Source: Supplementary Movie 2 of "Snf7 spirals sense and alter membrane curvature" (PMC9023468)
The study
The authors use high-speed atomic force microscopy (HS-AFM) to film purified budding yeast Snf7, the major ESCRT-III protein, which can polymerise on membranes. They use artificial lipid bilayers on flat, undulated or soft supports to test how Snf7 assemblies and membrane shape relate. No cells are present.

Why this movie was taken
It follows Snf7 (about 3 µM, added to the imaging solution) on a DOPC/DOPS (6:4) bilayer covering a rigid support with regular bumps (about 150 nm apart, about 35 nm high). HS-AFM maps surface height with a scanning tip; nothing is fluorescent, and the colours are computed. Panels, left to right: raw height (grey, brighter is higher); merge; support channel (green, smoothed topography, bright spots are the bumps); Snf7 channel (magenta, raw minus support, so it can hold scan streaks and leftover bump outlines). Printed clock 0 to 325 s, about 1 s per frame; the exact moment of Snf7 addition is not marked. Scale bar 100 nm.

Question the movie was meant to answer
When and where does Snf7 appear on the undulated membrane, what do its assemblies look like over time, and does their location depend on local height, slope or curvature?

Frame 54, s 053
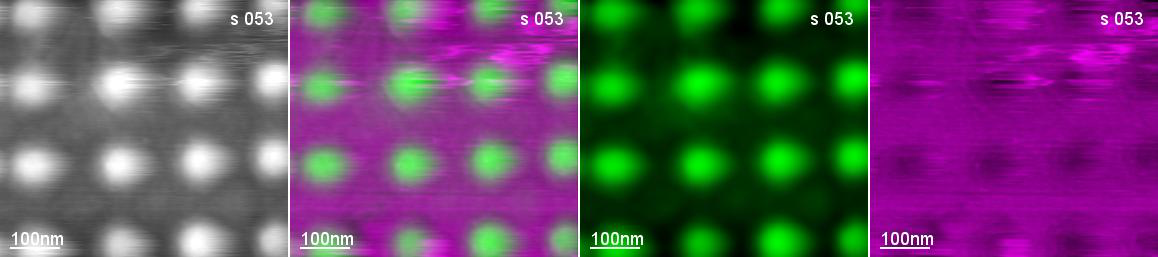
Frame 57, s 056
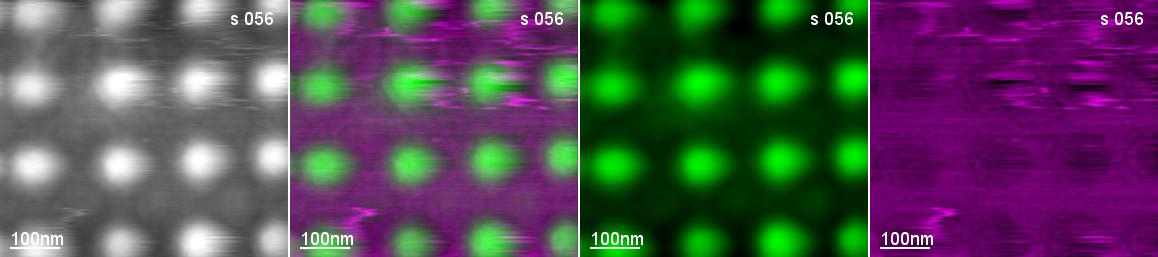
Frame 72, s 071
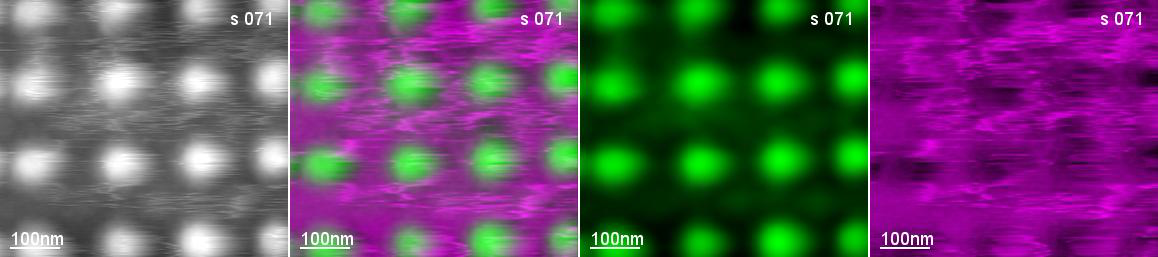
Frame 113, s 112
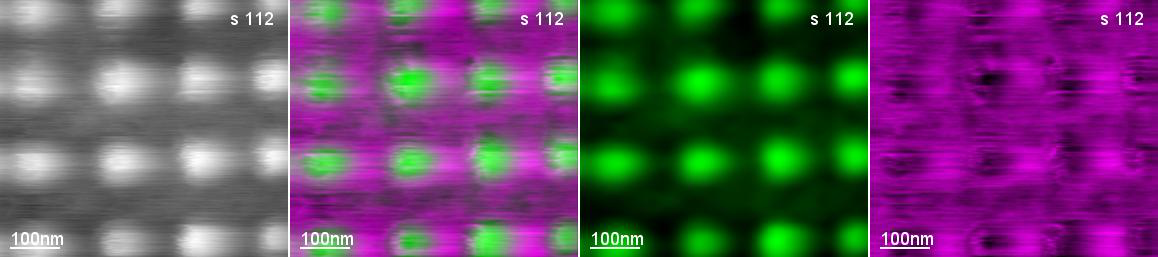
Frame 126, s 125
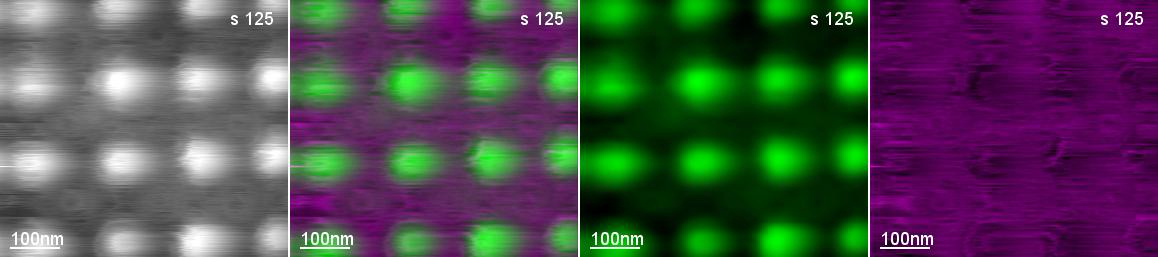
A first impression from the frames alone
Mobile strands come first, settled spirals later: possible capture and curling of filaments. Frames: strands 150-300 nm long appear at 47-54 s, change path or vanish within about a second, and settled nested rings are seen only from about 98-126 s. Established: Snf7 filaments have preferred curvature, and spirals are often explained by growth from a small ring or seed. Inference: at about 3 µM, preformed or rapidly formed filaments may land, slide and then curl, giving a second assembly route. The tip may cause the motion, and small seeds may be hidden in the streaks.

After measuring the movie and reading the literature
Loose Snf7 strands come before fixed rings
On a bumpy membrane the protein Snf7 first appears as wriggling strands and later as fixed rings; no strand could be followed into a ring there, one strand in a sister movie on a soft flat membrane does end as a pair of coils, and the apparent sudden calming at 112 s coincides with a change in the microscope image itself.

Snf7 is the ESCRT-III protein whose curved filaments make flat spirals. The first reader saw mobile strands before settled rings on a bumpy bilayer and asked whether filaments land and curl. The key test, following one strand into one ring, cannot be done in this movie: frames one second apart barely resemble each other while strands are present (correlation about 0.13). Landing from solution is also untestable here.

The order of events is real in this single movie. Before s 42 the valleys are quiet; from s 47 strands of about 140 nm, then about 270 nm, cross them. One corner holds such an object in 11 of 14 frames from s 47 to 60, with a changing outline. A finished bilayer without Snf7 shows none in two frames viewed. Strands appear first near the top and bottom edges and the middle fills last, so some may slide in from outside.

Settling has a gradual part and a step. Correlation rises from about 0.15 to 0.5 between s 65 and s 105, dips slightly at s 105-111, then jumps from 0.45 to 0.77 in one frame at s 111-112. In the same frames the edges of the rigid bumps soften by about 30%, and they soften again at s 121-122. I infer a change of tip, force or feedback. The paper says remodelling decreased abruptly once the surface was crowded, and Fig. 2 has no panel between 105 and 158 s. Gradual calming stands; the abruptness in this movie is confounded. Rings are visible before the step at three of six sites.

Movie 10, on a soft flat bilayer, gives one followed strand. It is about 260 nm long within two seconds, then carries a spiral at its lower end and a ring at its upper end, still linked. Two facts weaken it: the lower end already looked looped in its first full frame, and the spiral gained material, so growth took part. Two shorter objects probably close into rings, with flickering outlines. At least two other rings are whole when first seen, matching the authors' statement that rings usually come first. Coiling of strands is therefore a probable minor route, seen once clearly, with its cause untested.

The fast appearance does not prove preformed filaments: 8.5 nm/s is a crowded rate, and assumed fast addition at 3 µM could give about 90 nm/s.

The source paper, the nearest I opened, reports the early filaments and their mobility; preferred curvature makes coiling unsurprising. Deciding test: spin the protein just before addition, vary tip force and line rate, and count open versus closed first appearances.

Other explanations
(1) Small-ring seeding is the usual route. For: at least 2 rings in Movie 10 (upper right s 9, middle s 12) are whole in their first frame, and the authors say rings usually come first. Against: P3, one strand. I made no full census of open versus closed first appearances. As majority route 0.6. (2) Tip-dragged protein or debris: explains line-to-line jumps; not the recurring corner object in 11 of 14 frames nor its absence before s 42. Whole cause 0.08; contributor 0.5; no force series exists to test it. (3) The one-frame calming at s 111-112 is instrumental: bump edges soften at the same time, recover partly and soften again at s 121-122, while mean valley amplitude also drops. 0.8; cause (force, feedback, tip) unknown. A gentler tip could truly reduce stirring, so reduced motion at the step is not excluded. (4) Lipid tubes or vesicles: finished bilayer smooth in Movie 1; 0.03.

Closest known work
PMC9023468 (source, opened) is nearest: same early filaments, mobility and later spirals, and spiral doublets from preferred curvature. Left as new: one strand in Movie 10 that becomes a linked coil pair, not described in the passages read, and the imaging confound at s 111-112. PMC4720517 (opened, passages): Snf7 protofilaments with ~30 Å repeat by structure and EM; no live curling. PMC7260177 (opened, passages): CHMP4B spirals by HS-AFM, and a tomogram that separates filaments polymerised on lipid from those polymerised in bulk, so bulk filaments have precedent; no landing assay. PMC7545167 (septins) and PMC11919738 (Vipp1): abstracts only, not opened. The original loaded-spring and Snf7 turnover papers did not come up in the open collection, so they may already show strand curling.

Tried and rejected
Following a strand to a ring in Movie 2: not possible. Image blur as the full cause of the s 112 step: equal x-blur leaves it, but force or feedback changes remain. Ring onset by template match: jumps at s 110-115 and is confounded by the image change. Automatic lengths in Movie 10: overestimate jagged strips and fail for P3 after s 15 as neighbours raise the threshold. Frames s 131-133 show imaging jumps and were left out. Not run: full census of open versus closed first appearances in Movie 10.

